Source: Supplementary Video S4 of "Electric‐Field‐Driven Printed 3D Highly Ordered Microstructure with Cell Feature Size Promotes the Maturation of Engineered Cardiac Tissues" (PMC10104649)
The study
The authors print ordered grids of polylactic acid (PLA) fibres, seed them with cardiomyocytes derived from human induced pluripotent stem cells (hiPSC-CMs), and compare these cultures with cells on flat glass coverslips.

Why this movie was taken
It is part of the calcium-handling tests. hiPSC-CMs in a scaffold (fibre diameter about 20 µm, designed spacing 80 µm) were loaded with the calcium dye Fluo-4 AM (brighter when calcium rises) and filmed without any described stimulation, at room temperature. This is the colour-coded version of the fluorescence recording, apparently the one in Video S3 (8 days in culture, 1.5 min); the supplement's own cross-reference looks like a misprint. Colours are false colours for fluorescence signal; no colour key is shown, and blue is presumably low and yellow to red high. Single panel. The printed clock runs from 00:00 to 01:29, read as min:s. The methods give 20 Hz acquisition, but the movie has fewer distinct frames. No scale bar.

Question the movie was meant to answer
How does the calcium signal of the cells behave over time and across different parts of the scaffold?

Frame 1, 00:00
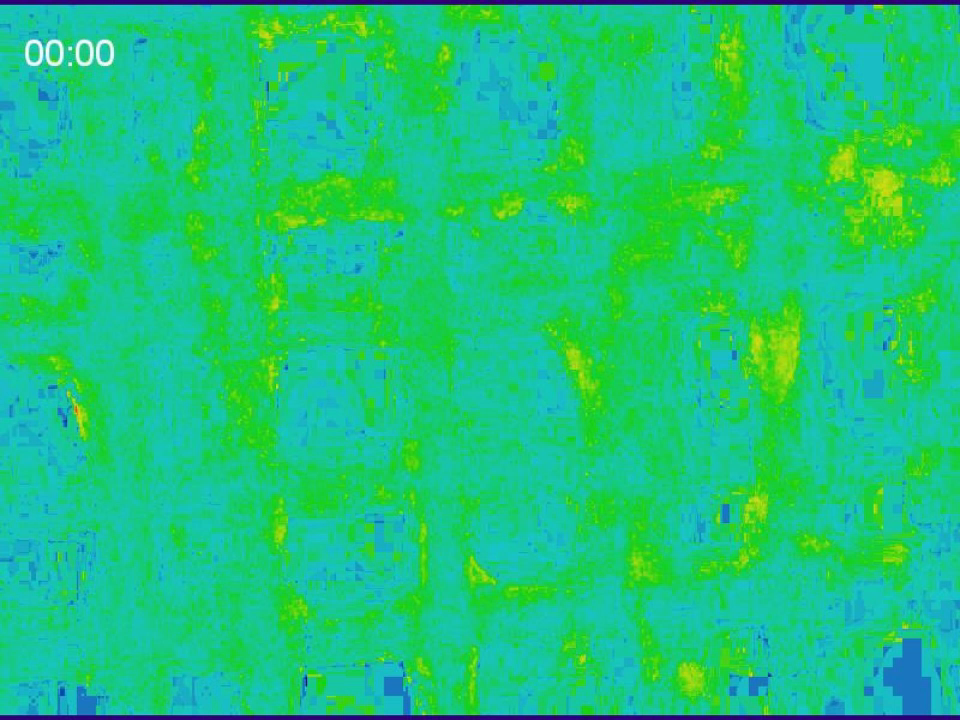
The system is a sheet-like network of human iPSC-derived cardiomyocytes growing on a grid of PLA fibres, which give the cells tracks to attach to and align along. Cardiomyocytes at this immature stage commonly beat without a pacemaker. In each beat, a spontaneous depolarisation opens L-type calcium channels, and the entering calcium triggers further release from the sarcoplasmic reticulum through ryanodine receptors. The calcium binds troponin to drive contraction, then SERCA and the sodium-calcium exchanger clear it. In hiPSC-CMs, L-type block abolishes the transients and SERCA block shrinks them (PMC3069979). Gap junctions can pass the depolarisation from cell to cell. Fluo-4 reports the cytosolic calcium part of this cycle, so the recording tests whether the cells fire unprompted, how regularly, and whether separate parts of the scaffold rise together. Room temperature should slow the cycle.

At 00:00 the cells show an intermediate Fluo-4 signal across most of the grid, with no sharp front dividing active from resting tissue. Signal is higher in patches along strands and near some crossings, and lowest in several openings, probably where cells are few or absent. The coding follows each place's signal relative to its own average, so the higher patches are not simply thicker or better-loaded clusters. A single frame cannot tell whether this is rest or part of a transient.

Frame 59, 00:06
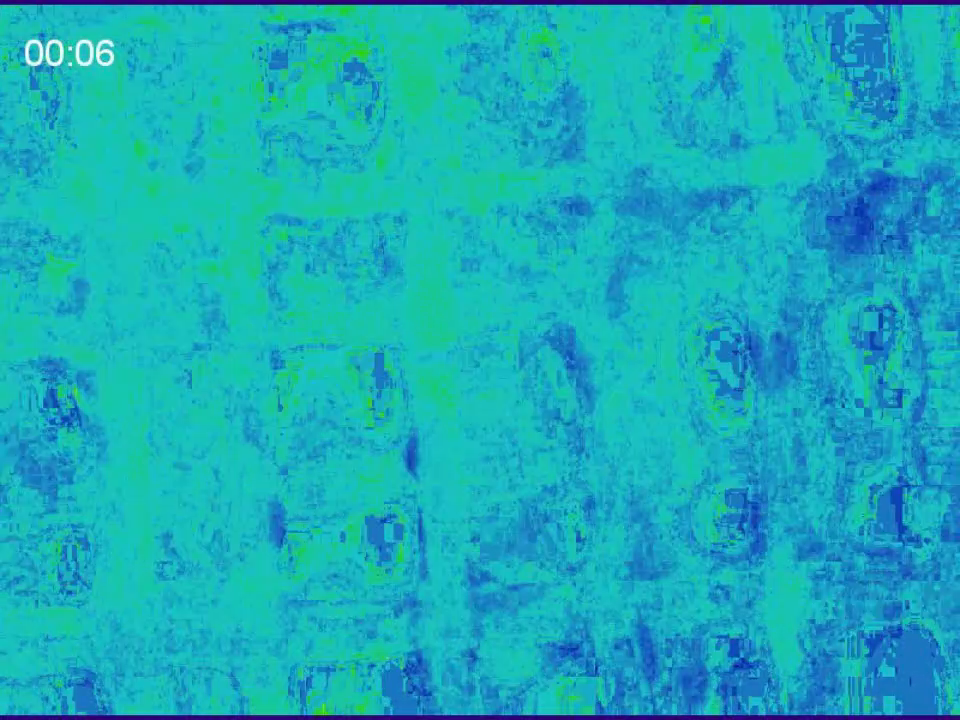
The cardiomyocytes are firing spontaneously and together: Fluo-4 signal falls across the grid by 00:01, peaks at 00:02, falls, peaks again at 00:04, bottoms out early in 00:06 and is just starting to rise again in this frame. The intermediate state at 00:00 was therefore the decline of a transient, not rest. Each rise probably reflects calcium entry and sarcoplasmic reticulum release, and each fall SERCA and exchanger clearance. Distant strands rise within the same sampled moment and both peaks share nearly the same pattern, which suggests electrical coupling, probably through gap junctions, though any wave could pass unseen between samples. Successive rises begin about 2.3 and 2.7 s apart, so no beat was skipped.

The grid looks almost even now because the upstroke has only begun. Cells bordering openings swing most and several openings barely rise. Some strands brightest at peak are lowest between beats, as expected when the coding shows change from each place's own average; contraction could still enlarge the swings.

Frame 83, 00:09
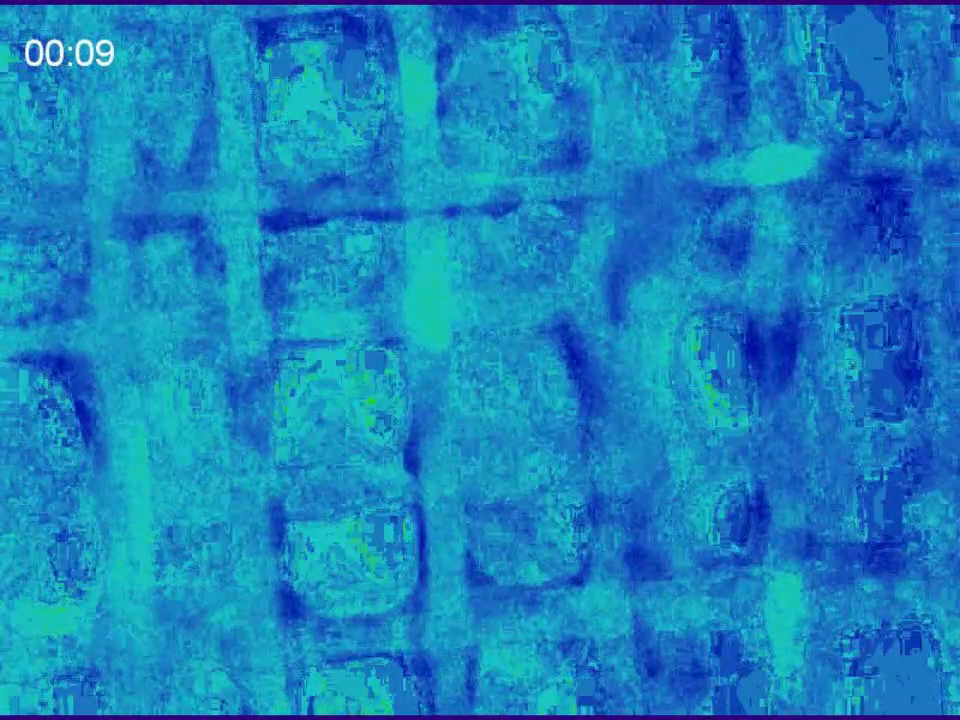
The cardiomyocytes carry the upstroke of 00:06 to a peak early in 00:07, then spend the next two seconds clearing calcium. The rise takes under about half a second and reaches the whole grid together; no travelling front is resolved, which still fits coupled cells. Half of the rise is lost within about 0.4 s of the peak and about four fifths within 0.8 s, then a slower tail continues to 00:09. That shape suggests quick calcium removal, probably mainly SERCA reuptake, followed by slower exchanger clearance and dye unbinding; room temperature would prolong it. No second beat interrupts the fall.

Cells along the edges of openings again peak highest and then sink lowest, as expected on a scale of change from each place's average. Short lengths of fibre that look relatively high at 00:09 rise only about 15 to 20% above their own resting signal, against more than 100% in opening-edge cells. They are also bright at rest in the uncoloured recording, so they probably hold trapped dye, glowing PLA or weakly responding cells, not retained calcium.

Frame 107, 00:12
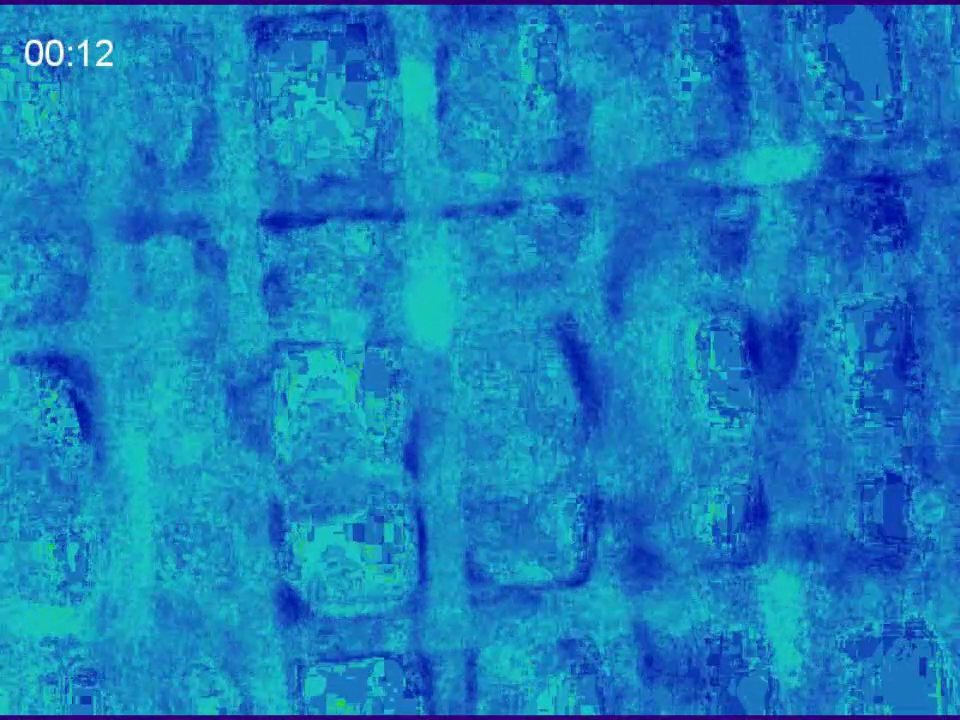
The cardiomyocytes fire one more spontaneous beat and then clear its calcium back to nearly the same resting state. Fluo-4 signal peaks together across the grid at 00:10, has fallen well back within about half a second, and then declines more slowly until little further change is visible between 00:11 and 00:12. The upstroke begins about 2.9 s after the previous one, a little longer than the intervals of about 2.3 and 2.7 s before it, so the rhythm is fairly steady and is probably set by spontaneously depolarising cells whose activity spreads through gap junctions. The near-identical low pattern at 00:09 and 00:12 suggests that each beat's calcium is removed before the next, with no visible build-up.

Cells bordering the openings go from above their surroundings at the peak to below them about a second later, passing through a moment when the grid pattern almost disappears. That crossover fits a scale of change from each place's average. Larger swings there could still reflect movement or less non-responding background light, rather than stronger calcium release.

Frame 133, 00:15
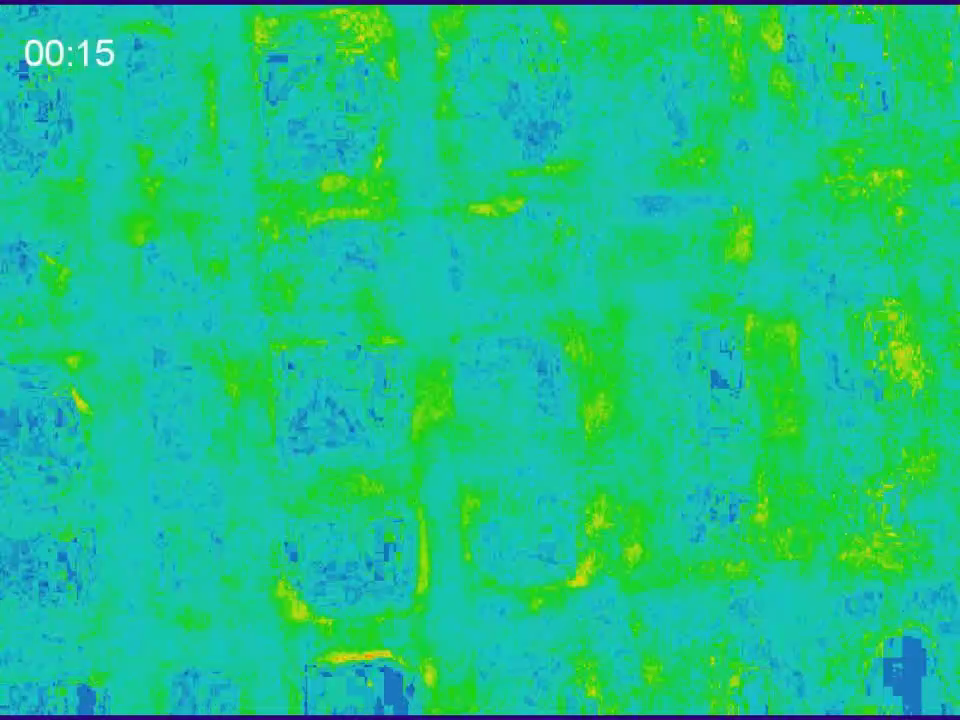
The cardiomyocytes complete another spontaneous beat, which starts just after the previous frame and peaks at about 00:13, clear its calcium, and are caught at the start of the next one at 00:15. Upstrokes have so far come 2.3 to 2.9 s apart, about 2.7 s on average, with no skipped beat, as expected if a fairly stable pacemaking source drives the network. Clearance again has a quick phase, with most of the rise lost within about 0.8 s, and a slower tail, with cells along the openings sinking lowest just before the next beat. Nothing visibly creeps upward beforehand, so the trigger is probably an abrupt depolarisation rather than gradual calcium build-up.

At 00:15 the same opening-edge cells lead the signal, but less strongly than at the last peak. This frame is the first of the upstroke, so it does not show a weaker beat. The thin, sharp rims may partly reflect contraction shifting cell edges. Distant strands are elevated together, consistent with coupling, and no front is resolved.

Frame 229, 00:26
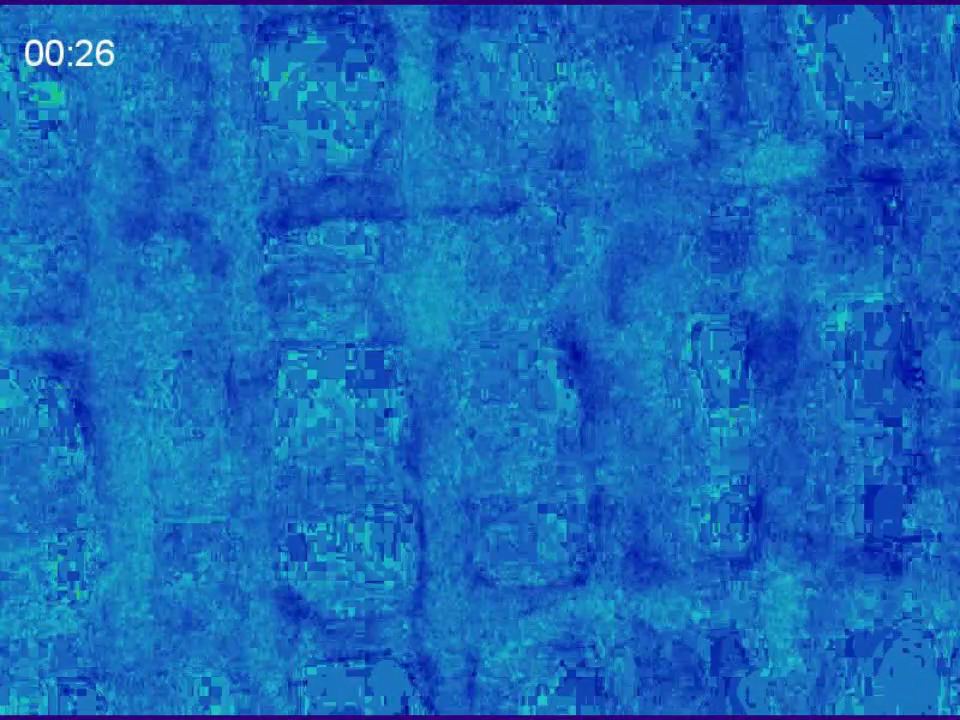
The cardiomyocytes keep beating spontaneously through this interval, and at 00:26 they are again near the bottom of a cycle, with most of the last beat's calcium cleared. After the beat under way at 00:15, full grid-wide transients peak at about 00:18, 00:21 and 00:24, each followed by a trough.

The upstrokes come about 2.7, 3.1 and 3.1 s apart, so the cycle has lengthened slightly since the first beats and none was skipped. The pacemaking cells are therefore probably slowing, perhaps from cooling or dye and light load. In other work, hiPSC-CM beating slows as temperature falls and stops near 20 °C (PMC10098744), so a room-temperature culture may have little reserve.

The same opening-edge cells lead each beat and sink lowest afterwards, so the spatial pattern of response is stable. Each rise is still about 0.6 times the resting signal, as at the start, so the beats have not weakened. Calcium shows no visible build-up, and distant strands still rise and fall together, consistent with coupling.

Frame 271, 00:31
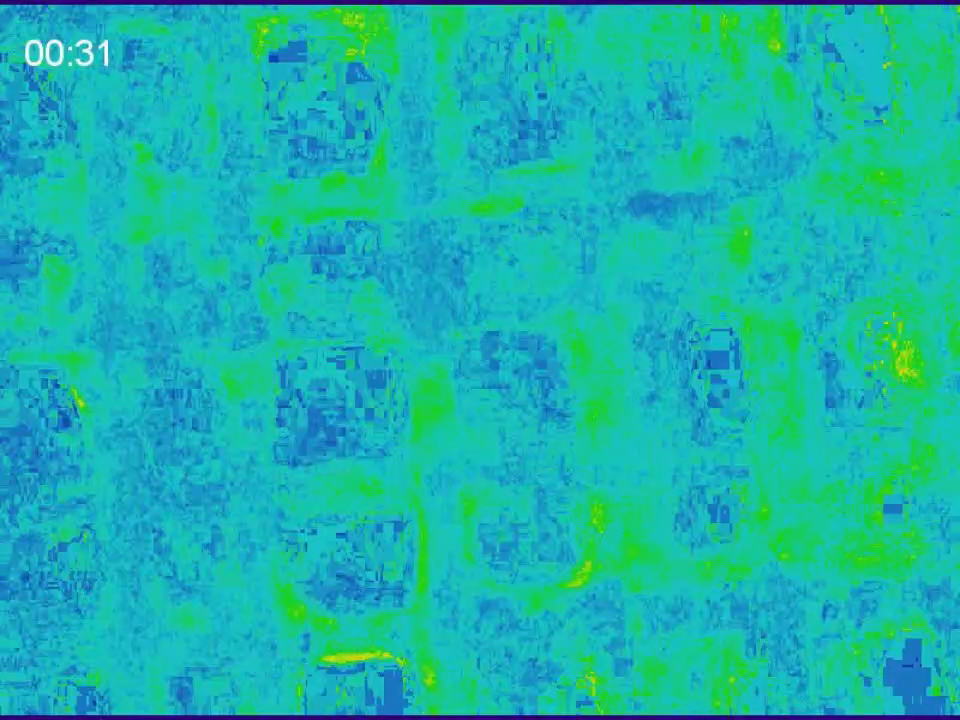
The cardiomyocytes complete another spontaneous beat and are already in the next by 00:31. Fluo-4 signal bottoms out at 00:27, rises across the grid and peaks in 00:28, falls through 00:29 and is lowest just before the new upstroke in 00:31. The two activations are about 3.4 s apart, so the rhythm keeps slowing. The jump out of the trough within one sample fits abrupt calcium entry and store release. Clearance, probably mainly by SERCA, removes half of the rise in about 0.4 s and four fifths in about 0.8 s. The matching troughs again argue against calcium build-up.

The same opening-edge cells lead both activations, while distant strands rise together, consistent with coupling. At 00:31, the first sample of the upstroke, the horizontal arm of an L-shaped stretch of cells around a crossing in the upper grid lags its neighbours. Delayed local activation or a slower calcium rise would explain this; a frame caught this early cannot show a weaker beat.

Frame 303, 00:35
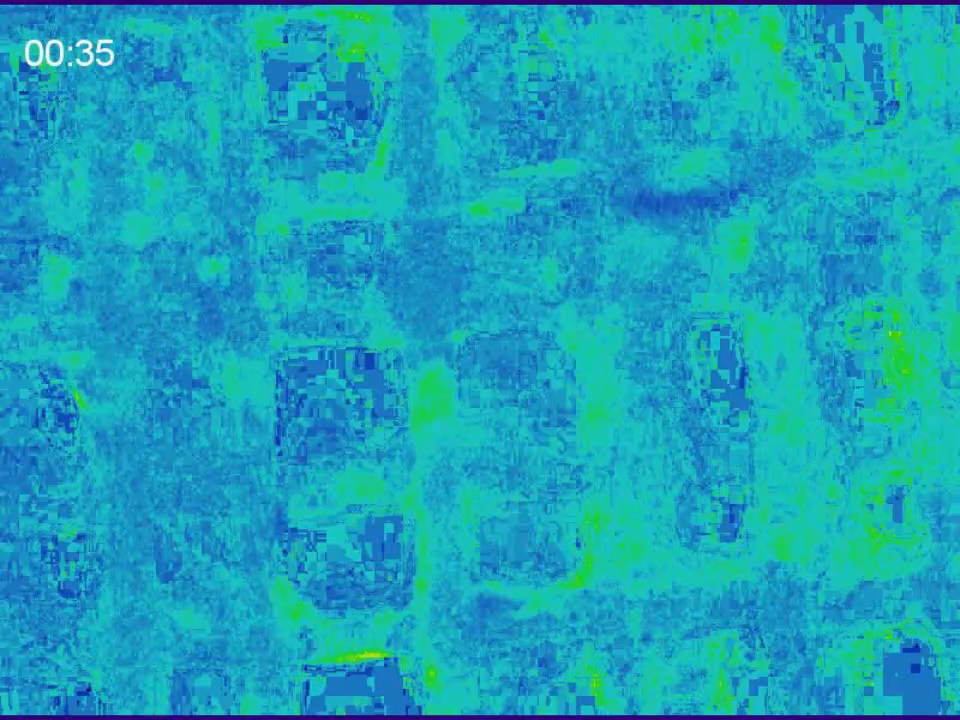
The cardiomyocytes finish the beat already under way at 00:31, clear its calcium and start the next by 00:35. Fluo-4 signal climbs further to a peak about half a second after the 00:31 frame, so that frame was the upstroke of a full-sized beat. Signal then drops quickly within the next second and more slowly to a trough late in 00:34, as expected if SERCA does most of the clearance early. This cycle lasted about 3.8 s, longer than before. Pacemaking has probably slowed further, perhaps through cooling or dye and light load.

The horizontal arm of the L-shaped stretch in the upper grid is low again at 00:35, after standing relatively high during the decay, so its transient is late and also slow to clear. Cell edges there barely shift as the beat starts, so contraction alone explains the lag poorly. Elsewhere it does contribute: the thin rim along an opening near the bottom shifts sideways as it brightens and returns within about a second.

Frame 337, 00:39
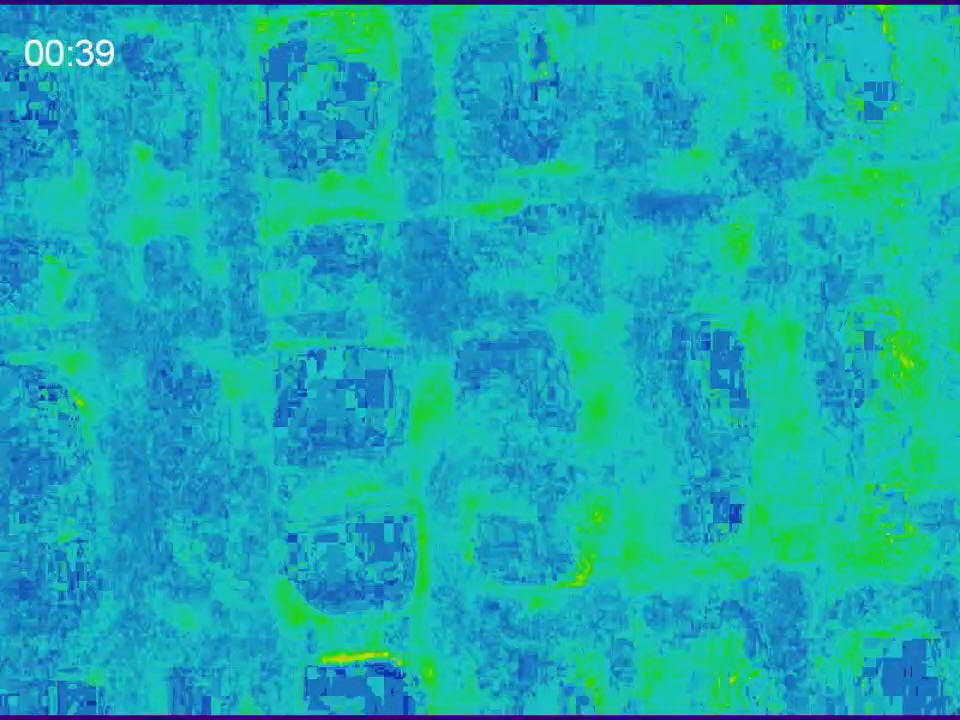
The cardiomyocytes complete another full spontaneous beat and are climbing into the next by 00:39. Fluo-4 signal peaks late in 00:35 and falls nearly to an even, low level during 00:36. It then sinks slowly through 00:38 before rising across the whole grid within one sample. Half of the rise is gone about half a second after the peak and most of it within a second, probably through SERCA.

The frames at 00:35 and 00:39 catch similar upstrokes, and the one at 00:39 is slightly further along. The cycle is about 4 s, a little longer than the last one, so pacemaking is still slowing gradually rather than losing beats.

The arm of the L-shaped stretch stays relatively high during the decay and is low again on this upstroke, as a locally delayed and slowly cleared transient would be. The thin rim near the bottom also returns. Contraction probably adds to the rim, which shifts with each beat, but shortening usually trails calcium in cardiomyocytes and explains the arm's lag less well.

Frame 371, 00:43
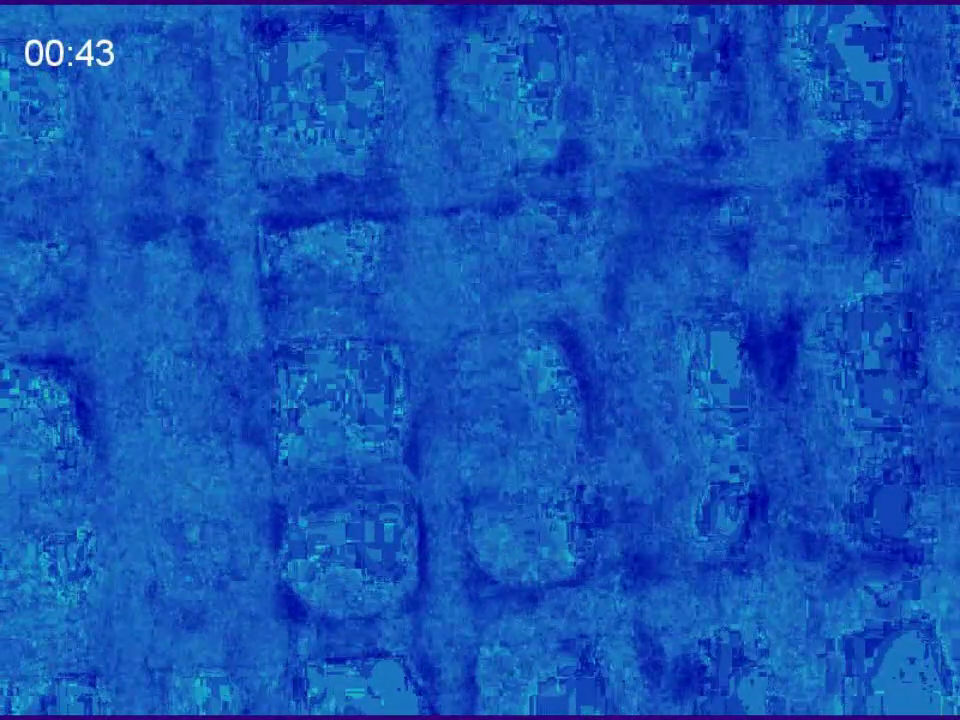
The cardiomyocytes complete one spontaneous beat and are back at rest by 00:43, with the next beat now due. Fluo-4 signal is still high, and higher in several opening-edge cells, late in 00:39. It falls to an almost even low level within about a second, then drifts down until 00:42 and barely changes afterwards. Quick removal, probably mainly by SERCA, is thus followed by a slow tail and a quiet diastolic interval. About 4 s have passed since the last activation, which equals the previous cycle, so the quiet frame does not show a missed beat. The longer diastole than at the start fits slower spontaneous depolarisation, perhaps from cooling or dye and light load.

The arm of the L-shaped stretch in the upper grid catches up late, stays above its neighbours during early decay, then joins them at rest by 00:43, as a delayed, slowly cleared transient would. Cells that rose most, as between the right-hand openings, again sink lowest.

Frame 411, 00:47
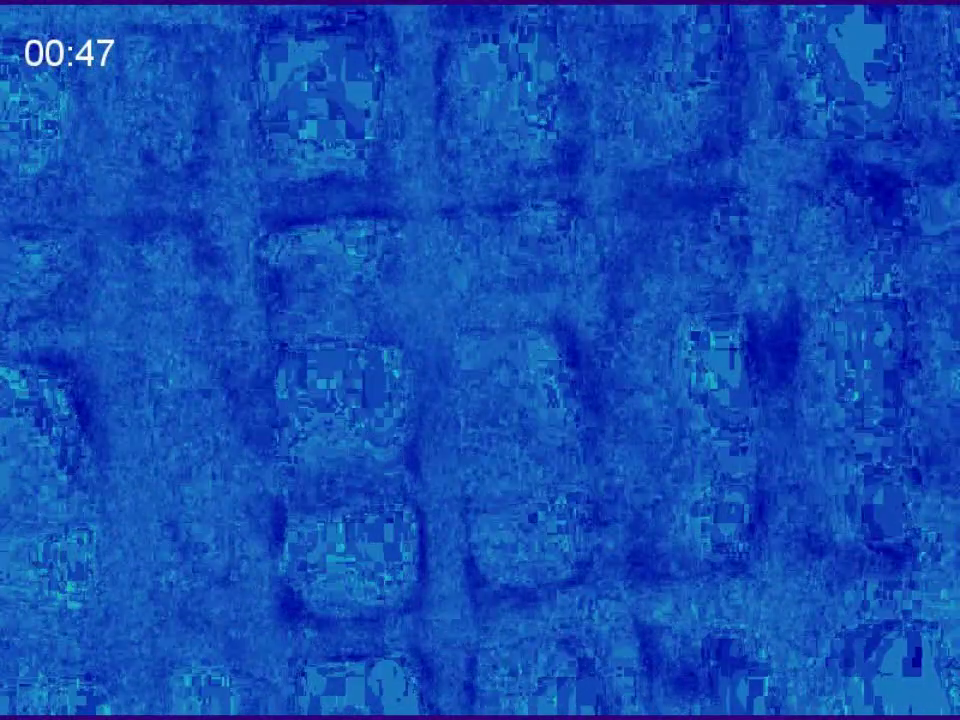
The cardiomyocytes fire one spontaneous beat in 00:43, just after the quiet frame, then clear its calcium and are at rest again by 00:47. Fluo-4 signal rises across the grid within one sample, highest in the opening-edge cells, and falls to an almost even low level by the end of 00:44. It then sinks slowly until about 00:46, with little change after. This beat came about 4 s after the one before, so it was on time. No new upstroke has appeared by late 00:47, so the next cycle already exceeds 4.5 s. Slower spontaneous depolarisation still fits, with cooling or light load as guesses.

The arm of the L-shaped stretch in the upper grid again stays above its neighbours in early decay: a second after the peak it typically keeps about 40% of its rise, against about 10% for the grid. A small patch near the right-hand openings keeps about 20%. Both then merge with their surroundings, so clearance differs locally. The matching resting pattern at 00:43 and 00:47 shows no visible calcium build-up.

